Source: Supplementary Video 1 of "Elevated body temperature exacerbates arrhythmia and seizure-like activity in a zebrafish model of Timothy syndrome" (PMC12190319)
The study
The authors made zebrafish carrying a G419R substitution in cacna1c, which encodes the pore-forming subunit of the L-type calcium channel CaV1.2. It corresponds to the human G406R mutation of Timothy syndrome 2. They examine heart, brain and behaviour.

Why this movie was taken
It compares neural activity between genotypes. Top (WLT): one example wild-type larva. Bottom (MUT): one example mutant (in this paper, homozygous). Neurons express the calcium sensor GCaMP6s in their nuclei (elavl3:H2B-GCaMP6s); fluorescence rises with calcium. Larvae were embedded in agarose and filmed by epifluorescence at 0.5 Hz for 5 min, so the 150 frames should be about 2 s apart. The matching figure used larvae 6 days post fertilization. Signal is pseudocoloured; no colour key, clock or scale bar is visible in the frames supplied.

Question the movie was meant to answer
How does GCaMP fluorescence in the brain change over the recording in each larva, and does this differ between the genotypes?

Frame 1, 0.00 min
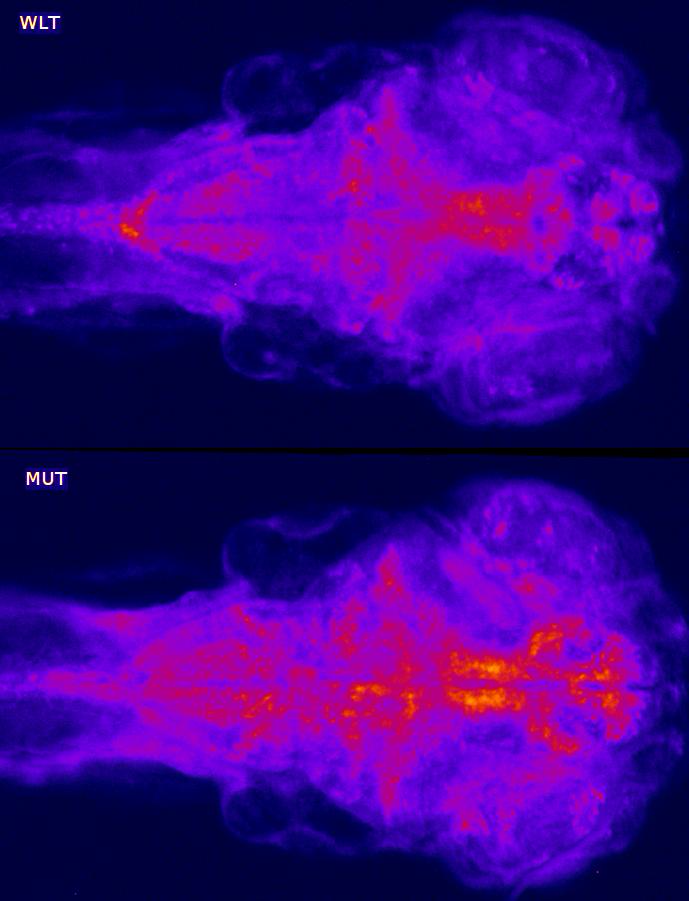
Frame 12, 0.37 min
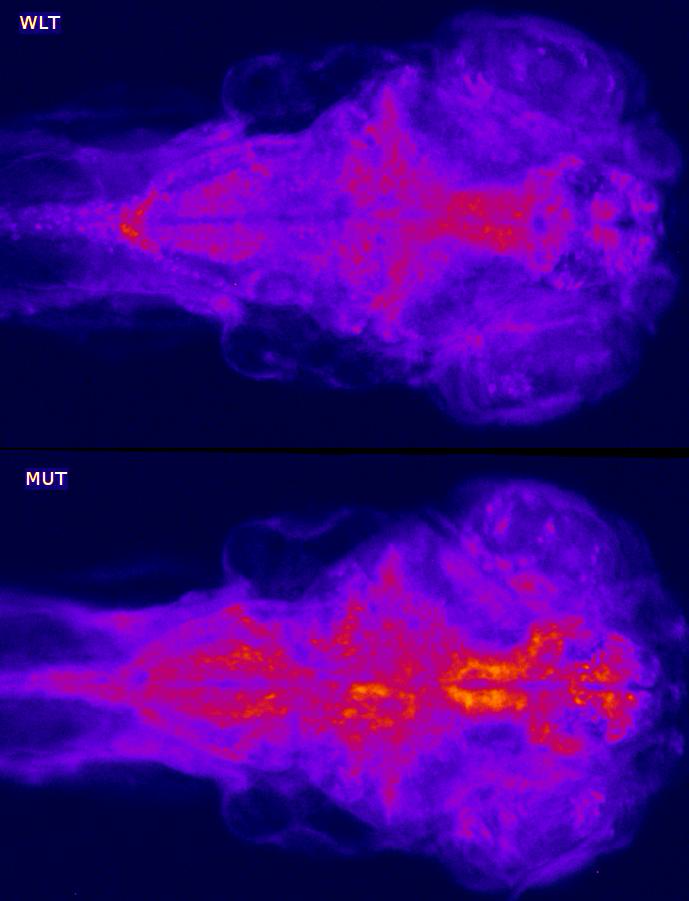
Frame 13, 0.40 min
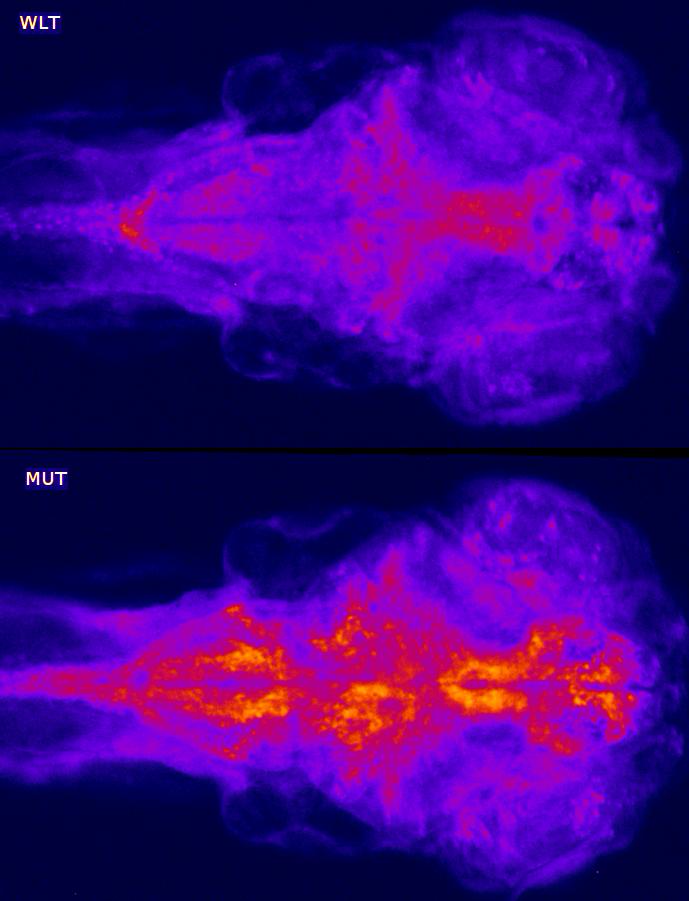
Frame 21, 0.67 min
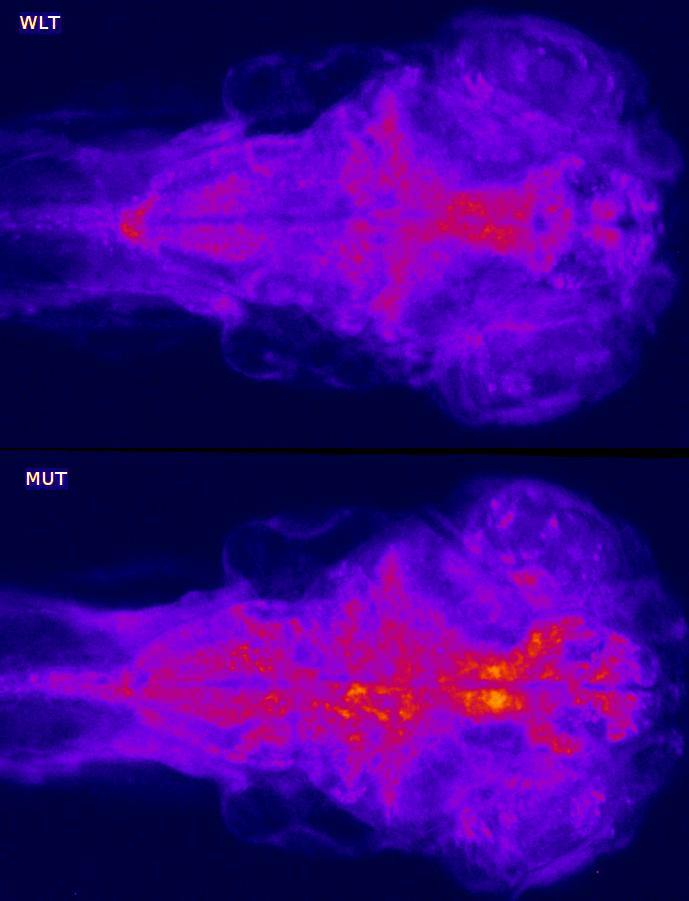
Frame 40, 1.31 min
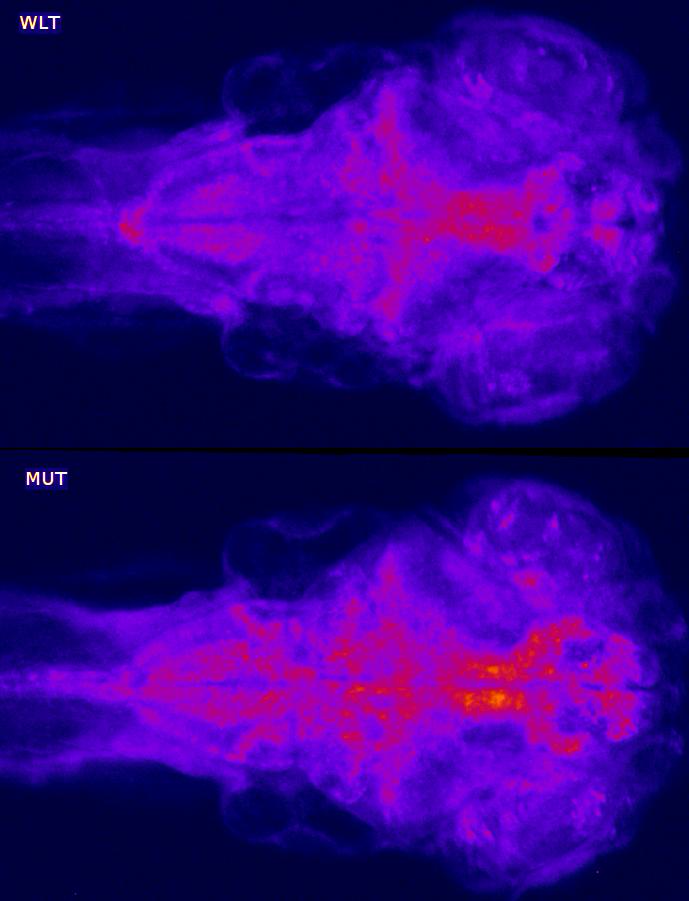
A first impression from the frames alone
The two larvae follow opposite trends: the mutant becomes quieter while the wild type's local events become more frequent. Seen: the mutant's largest burst is at 0.40 min, its forebrain and hindbrain then step down, and by 4.5-5.0 min it resembles the wild type except in the paired clusters between the eyes. The wild type shows one clear event in the first 2.4 min, then repeated cerebellar-region events at 2.42, 3.42, 3.69, 3.83 and 4.90 min. The contrast between genotypes therefore depends on when in the recording it is measured. Inference: the mutant may respond more strongly to mounting or to onset of the excitation light and then adapt, rather than being permanently more active. Bleaching explains shared dimming but not a rise in event frequency in one animal.

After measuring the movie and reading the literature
Mutant brain settles; wild-type increase not established
In one pair of fish the mutant's brain activity drops after about two minutes but stays above the wild type's, while the wild type shows no overall increase, only more small flashes on one side and fewer on the other.

The first reader saw opposite trends: a mutant brain going quiet while the wild type's local events multiplied. There is one larva of each genotype, and the decisive tests, cohort traces by minute and a known lamp-on time, cannot be run here.

The mutant does settle. Its largest burst, about 24 s into the file, covers three quarters of the brain. With decay removed, active area falls from about 20% in minutes 1-2 to about 9-10% in minutes 3-5, and hindbrain fluorescence falls 27%. But the later bursts do not shrink steadily, and 8 onsets against 3 between the two halves is compatible with chance.

The wild-type increase is not established. Bleach-resistant rises are 1.7, 0.7, 1.9, 1.2 and 1.2% of brain blocks per minute: a lull in minute 2, not a climb. Larger onsets number 3 before and 2 after frame 80; the smallest number 4 and 6. The upper cerebellar-region patch, which the reader probably noticed, does show more events later (1, 0, 3, 2, 3), while its partner on the other side shows fewer (2, 2, 2, 1, 0). The reader's own count has p = 0.12. Injected 10% events were found equally in every minute, though 6% events mostly were not.

The reader was right that the contrast depends on when it is measured. Brightness converges (ratio 1.24 to 1.04), including the bright midline cluster, which was claimed as the exception. Yet an activity excess remains in the mutant in minutes 3-5: about 1.8-2.4 fold in rises, 2.8-3.8 fold in active area.

This matters modestly for the preprint's measure, the largest change over the minimum at each voxel. In these pixels the wild type usually peaks in the first five frames and is lowest in the last minute, while one burst sets most of the mutant's value. Removing a fitted decay cuts 0.34 to 0.24 and 0.74 to 0.41, keeping the order. The published version already uses detrended area under the curve, and the cohort difference holds.

Why the mutant is more active early is untested. Light-onset responses are known: another group habituated larvae for 15 min and dropped the first 5 s; a light-sheet study found no change between halves of long runs. The mutant's 24 s delay argues against a simple onset response. An exaggerated early phase in this mutant remains a modest possibility, and chance burst timing is not excluded.

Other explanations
1. Opposite genotype trends (the reader's): about 8%. For: upper-patch counts 1, 0, 3, 2, 3; small onsets 4 v 6 and 3 v 5. Against: lower patch 2, 2, 2, 1, 0; larger onsets 3 v 2; total rising area flat; p = 0.12 on the reader's count.

2. Exaggerated mutant response to light or mounting, then adaptation: about 12%. For: the mutant/wild-type ratio falls about 2-3 fold in rises after minute 2. Against: an excess remains in minutes 3-5; the burst is delayed 24 s; the published cohort difference survives detrending, though that does not test timing.

3. Chance timing of irregular bursts: about 15% as the sole cause of the mutant's drop. For: one larva, 8 v 3 onsets, p about 0.11. Against: brightness falls further than in the wild type in every region.

4. Bleaching alone: about 5%. For: ear area dims in both. Against: an event-free decaying trace gives 0-0.15% active time at the 31-frame window, against 9-24% in the mutant.

5. Light-dependent loss of transient size: possible contributor, overlapping the others. Transients vanished reversibly at higher laser power in one study, but that followed a power change, not time.

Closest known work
Nearest opened: PMC8184515, stxbp1b mutants. Same: larger, longer events in a mutant, and a known response to light onset, handled by at least 15 min habituation and dropping the first 5 s. Differs: gene, and a seconds-long effect. What is left as new is only a possible minute-scale settling in this mutant, seen in one larva.
- PMC13724642 (passages opened): same study, published. Same genotype difference after detrending; no within-recording trend in the passages read.
- PMC3620503 (opened): no significant activity difference between halves of 20-60 min runs; expected rapid habituation to 488 nm. Differs: wild type only.
- PMC6899022, gabrg2 (title and opening only): light-provoked seizures; a lead, not a test.
- PMC11167523 (opened): nuclear GCaMP6s, spontaneous and light-evoked activity in a cilia mutant; different question.

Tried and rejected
- My first draft said the wild type is busiest in minute 1, that its activity falls, and that the mutant stays three times higher. Withdrawn: the first-minute value rises with the baseline window (4.9, 8.3, 16.4%), an event-free trace gives up to 1.2% (wild type) and 9.2% (mutant) at the 51-frame window, and bleach-resistant rises put wild-type minute 3 level with minute 1.
- Decay removal used one fitted curve per brain, so regional differences in decay remain.
- Drift, repeats and splices: none found. The first shift check, on unmasked frames, read zero and was replaced.
- One-frame spikes (wild-type frame 5; mutant about 97 and 129-130) look like brief movement; wild-type peaks at 2, 5 and 9 are also less secure, so half-by-half counts start at frame 11.
- Connected-event counts are biased because large bursts merge.

